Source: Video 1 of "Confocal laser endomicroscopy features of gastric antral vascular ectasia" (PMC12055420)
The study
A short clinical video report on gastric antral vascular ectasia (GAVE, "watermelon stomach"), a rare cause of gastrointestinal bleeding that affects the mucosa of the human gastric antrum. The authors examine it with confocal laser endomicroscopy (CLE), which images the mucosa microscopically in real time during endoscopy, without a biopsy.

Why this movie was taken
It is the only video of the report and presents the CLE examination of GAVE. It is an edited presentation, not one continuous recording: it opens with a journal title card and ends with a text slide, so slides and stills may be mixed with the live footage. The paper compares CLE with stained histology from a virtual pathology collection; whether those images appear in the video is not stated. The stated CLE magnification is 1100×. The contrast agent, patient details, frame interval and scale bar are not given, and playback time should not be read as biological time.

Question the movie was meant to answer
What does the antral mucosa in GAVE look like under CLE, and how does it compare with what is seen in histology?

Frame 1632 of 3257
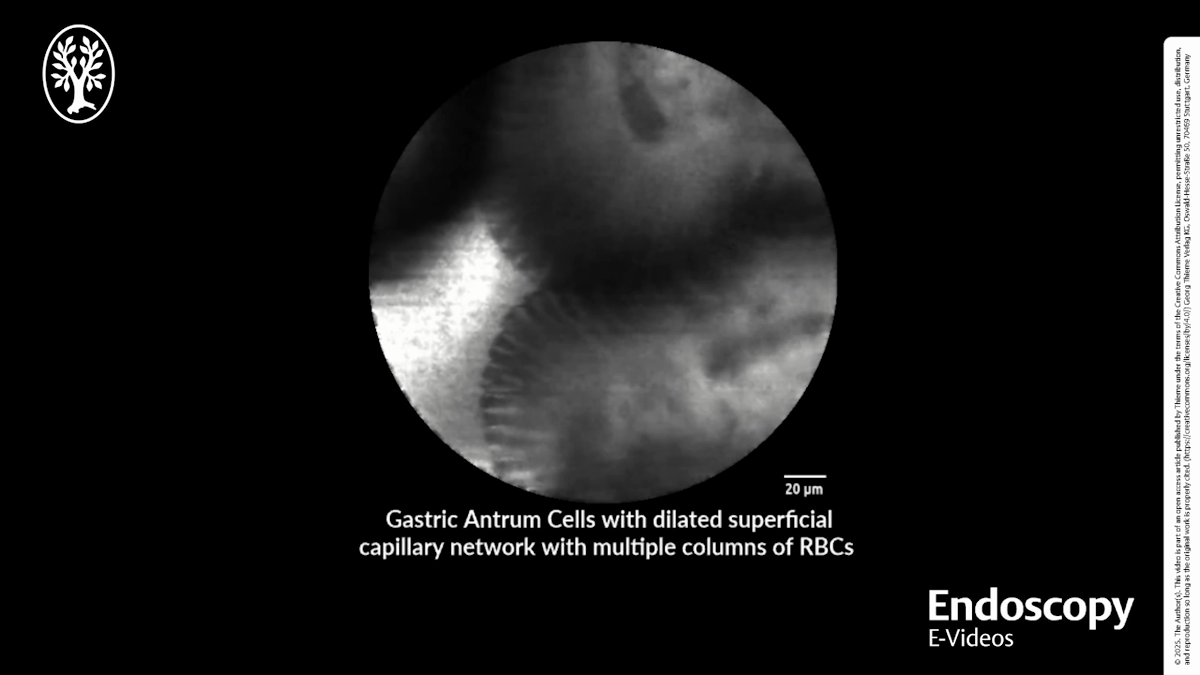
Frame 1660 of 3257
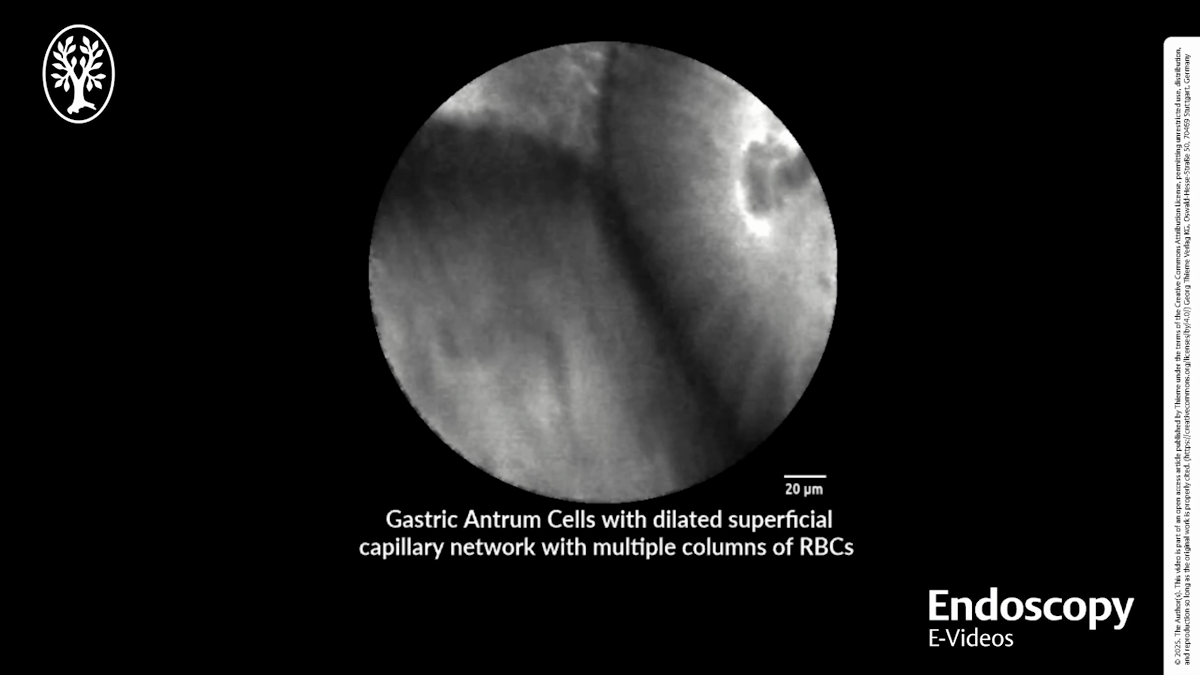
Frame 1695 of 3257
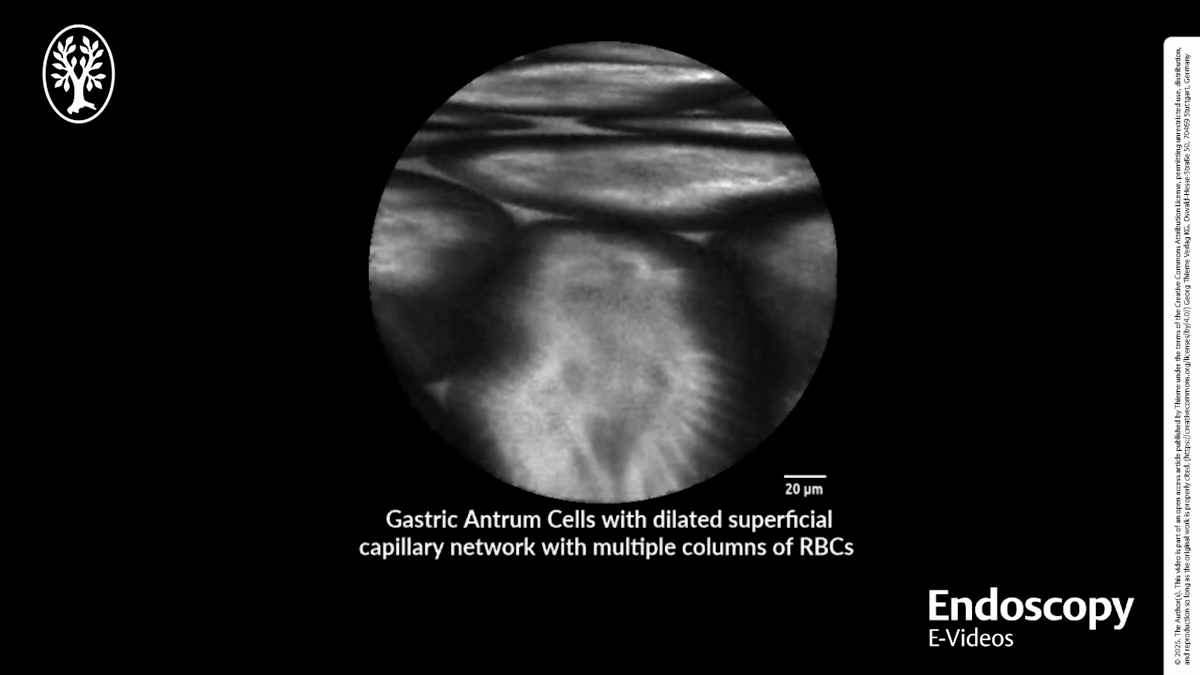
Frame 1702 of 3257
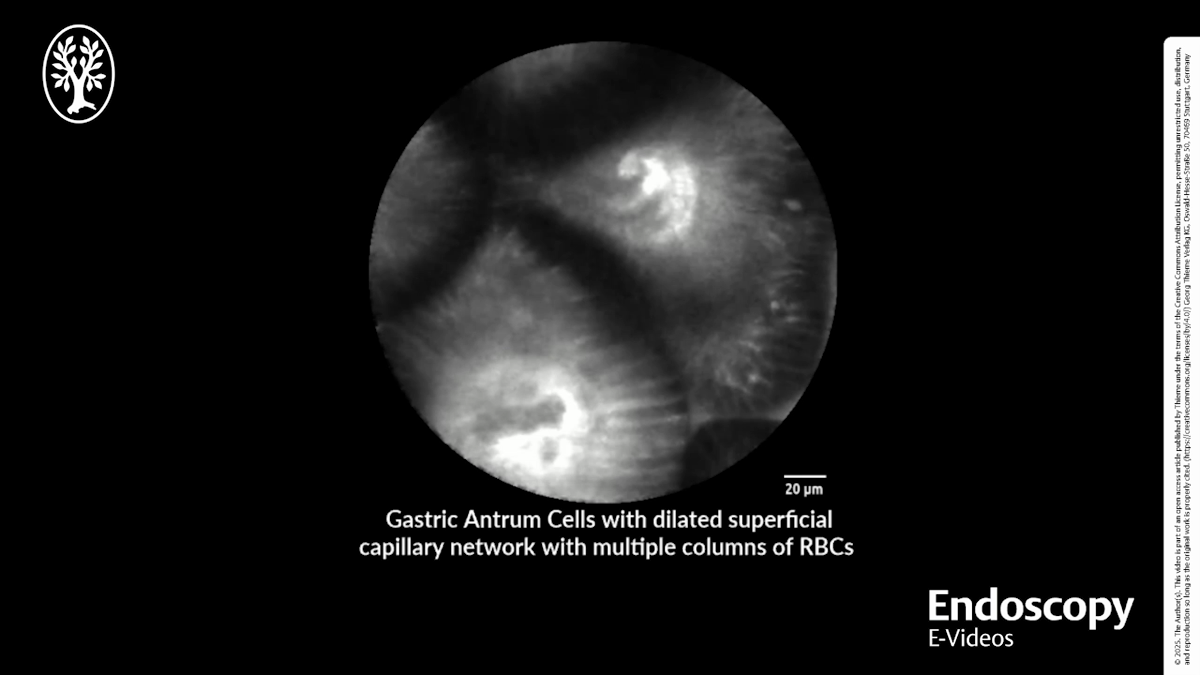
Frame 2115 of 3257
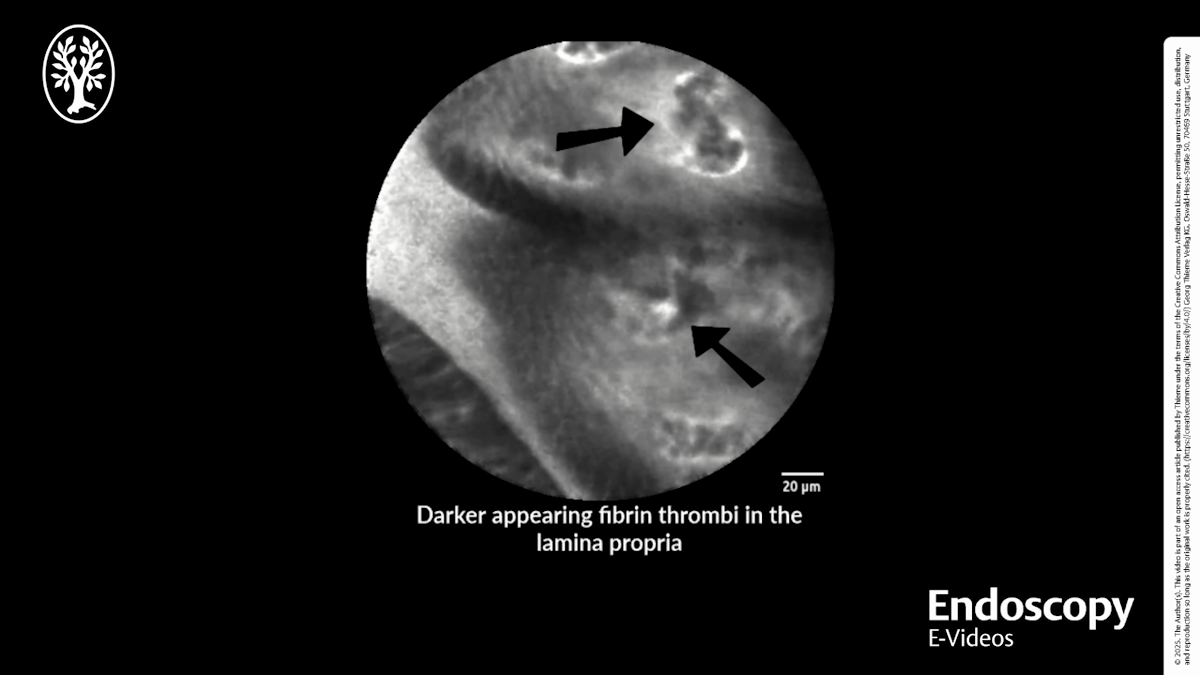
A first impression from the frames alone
Vessel-like profiles in one field differ in their bright rim, which may separate packed red cells from occlusion. Seen: the upper profile has distinct dark bodies within a continuous intense rim, while the nearby wedge is more uniform and lacks a complete rim, with bright dye only on one side. Both share the same image, so dye timing alone does not readily explain the contrast. Inference: a preserved plasma sleeve would favour a patent vessel holding red cells, and its loss would favour an occluding clot. This would divide the two profiles that the authors label alike. Depth and wall angle could also hide a rim.

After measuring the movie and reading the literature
Bright edge does not prove which vessel clotted
In a video of diseased stomach lining, two dark spots labelled as clots look different: one has a patchy bright edge and visible round bodies, the other is smoother; but the bright-edged one shows no visible movement inside and no tissue was stained, so the edge cannot tell us which is a clot.

The tests that would decide this, staining for fibrin and platelets, a focus series, and timed footage of these vessels, are not possible with this file. What follows is about appearance.

The labelled site is two freeze-frames of one field, swapped at sampled frame 2113 with the tissue moved by about 10 um. The first reader's description partly holds. By hand-drawn outline the upper profile is rimmed on 59-61% of its measurable edge and the wedge on 34-37%; an unlabelled third profile scores 48-64%. The upper profile is more granular. But its rim is not continuous, the wedge has a partial one, and with 27 small outline changes the ranges overlap (medians 0.46 and 0.34).

One result went against my scepticism. Across 10 profiles that I picked by eye, rim and granularity rise together (Spearman 0.77, p = 0.01), and texture of the surrounding tissue, a crude focus measure, does not follow rim. So the pairing of rim with visible bodies is probably a real pattern in this movie. The series is graded, however: two unarrowed profiles have the wedge's rim score, and three others have less.

The step from rim to patency is not supported. In the one rimmed vessel seen twice, both lobes of the contents match between stills (r = 0.95-0.97) and move with the wall. Planted shifts of 8 px (about 4 um) drop the match to 0.73-0.83 and rearranged contents to 0.53, so movement of that size would have shown. The rimmed vessel therefore shows no visible flow. The interval between stills is unknown and could be one scan, so this proves neither stasis nor clot. It is one vessel.

My preferred account, about 60% and inferred, is that these are capillaries filled with red cells, cut in different ways, under uneven dye. A clot in the wedge alone, as the first reader suggests, stays possible at about 12%. I could not show a rim appearing with focus, so that refutation was not met.

The paper gives no criterion for a thrombus and no matched biopsy. Its Fig. 2b arrows only the wedge as a clot, while the video arrows both. That labelling mismatch is seen directly. The rim is not discussed.

The nearest study opened, in rat brain, tested dark gaps in dyed plasma against histology and found agreement in 1 of 6 and 1 of 11 animals (PMC3996193). What is left as new is a small, unblinded description in one patient video, of modest interest without staining.

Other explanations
A. First reader: rim kept = patent vessel with red cells; rim lost = occluding clot. About 12%. For: rim-granularity correlation in 10 profiles; wedge smoother; Fig. 2b arrows only the wedge. Against: wedge keeps a partial rim; same rim score in 2 unarrowed profiles; no visible flow in the 1 rimmed profile testable. Stasis without a clot would also be still, so this does not exclude A.

B. Both are clots or stagnant blood, as the video says. About 15%. For: contents of both unchanged between the stills. Against: separate bodies in the upper one; interval may be one scan.

C. The wedge is not a vessel (stroma, cell cluster or cut pit edge). About 10%. For: no closed wall. Against: none decisive.

D. Display or noise artefact. About 3%. Against: profiles move with tissue while fibre noise stays at zero shift.

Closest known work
Nearest opened: PMC3996193. Two-photon imaging of rat brain vessels; still dark gaps in plasma dye were called suspected erythrocyte thrombi, and histology agreed in 1 of 6 animals (arteriolar) and 1 of 11 (capillary). Same: clots inferred from dark gaps in dyed plasma. Differs: organ, species, dye, use of motion, no rim criterion.

PMC6584847 and PMC5575283 (passages opened): fluorescein endomicroscopy of gastric and rectal cancer at 12 frames/s scoring vessel size, leakage and defective flow; the latter says only a moving picture records flow. Differs: cancer, no fibrin or rim test.

PMC3263616 (passages opened): GI tumour vessels, capillaries and single red cells seen; no rim rule.

Left as new: only a rim-and-granularity description in GAVE, n = 10 profiles in one edited video, without ground truth. Searches covered open titles and abstracts only.

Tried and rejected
- Withdrawn from my first draft: that the live granular vessel's rim truly changes from 21 to 52% as it drifts. With 27 jittered outlines the medians run 0.19 to 0.42 with ranges as wide as 0.00-0.52; template drift could explain this. Dark epithelium on its left also inflates its rim score.
- Withdrawn: that scaling the outline by 15% 'removes' the contrast. A mis-sized outline simply misses a thin rim; a check's jitter is the fairer test.
- Withdrawn: that a rimless blob gains a rim. Its rim stays 0.06-0.26 from 2281 to 2317 with loose outlines, so the focus-change refutation was not met.
- Automatic outlines leaked or swallowed the arrow. Several first outlines missed their target, redrawn in checks.
- Same field in live footage: not found. Tracking of 2281-2323 failed at a jump.
- Interior v rim correlation over time in the live granular vessel: both decay alike, 0.90/0.91 to about 0.65-0.76; no separate cell motion seen, but no naturally flowing vessel was found as a control.

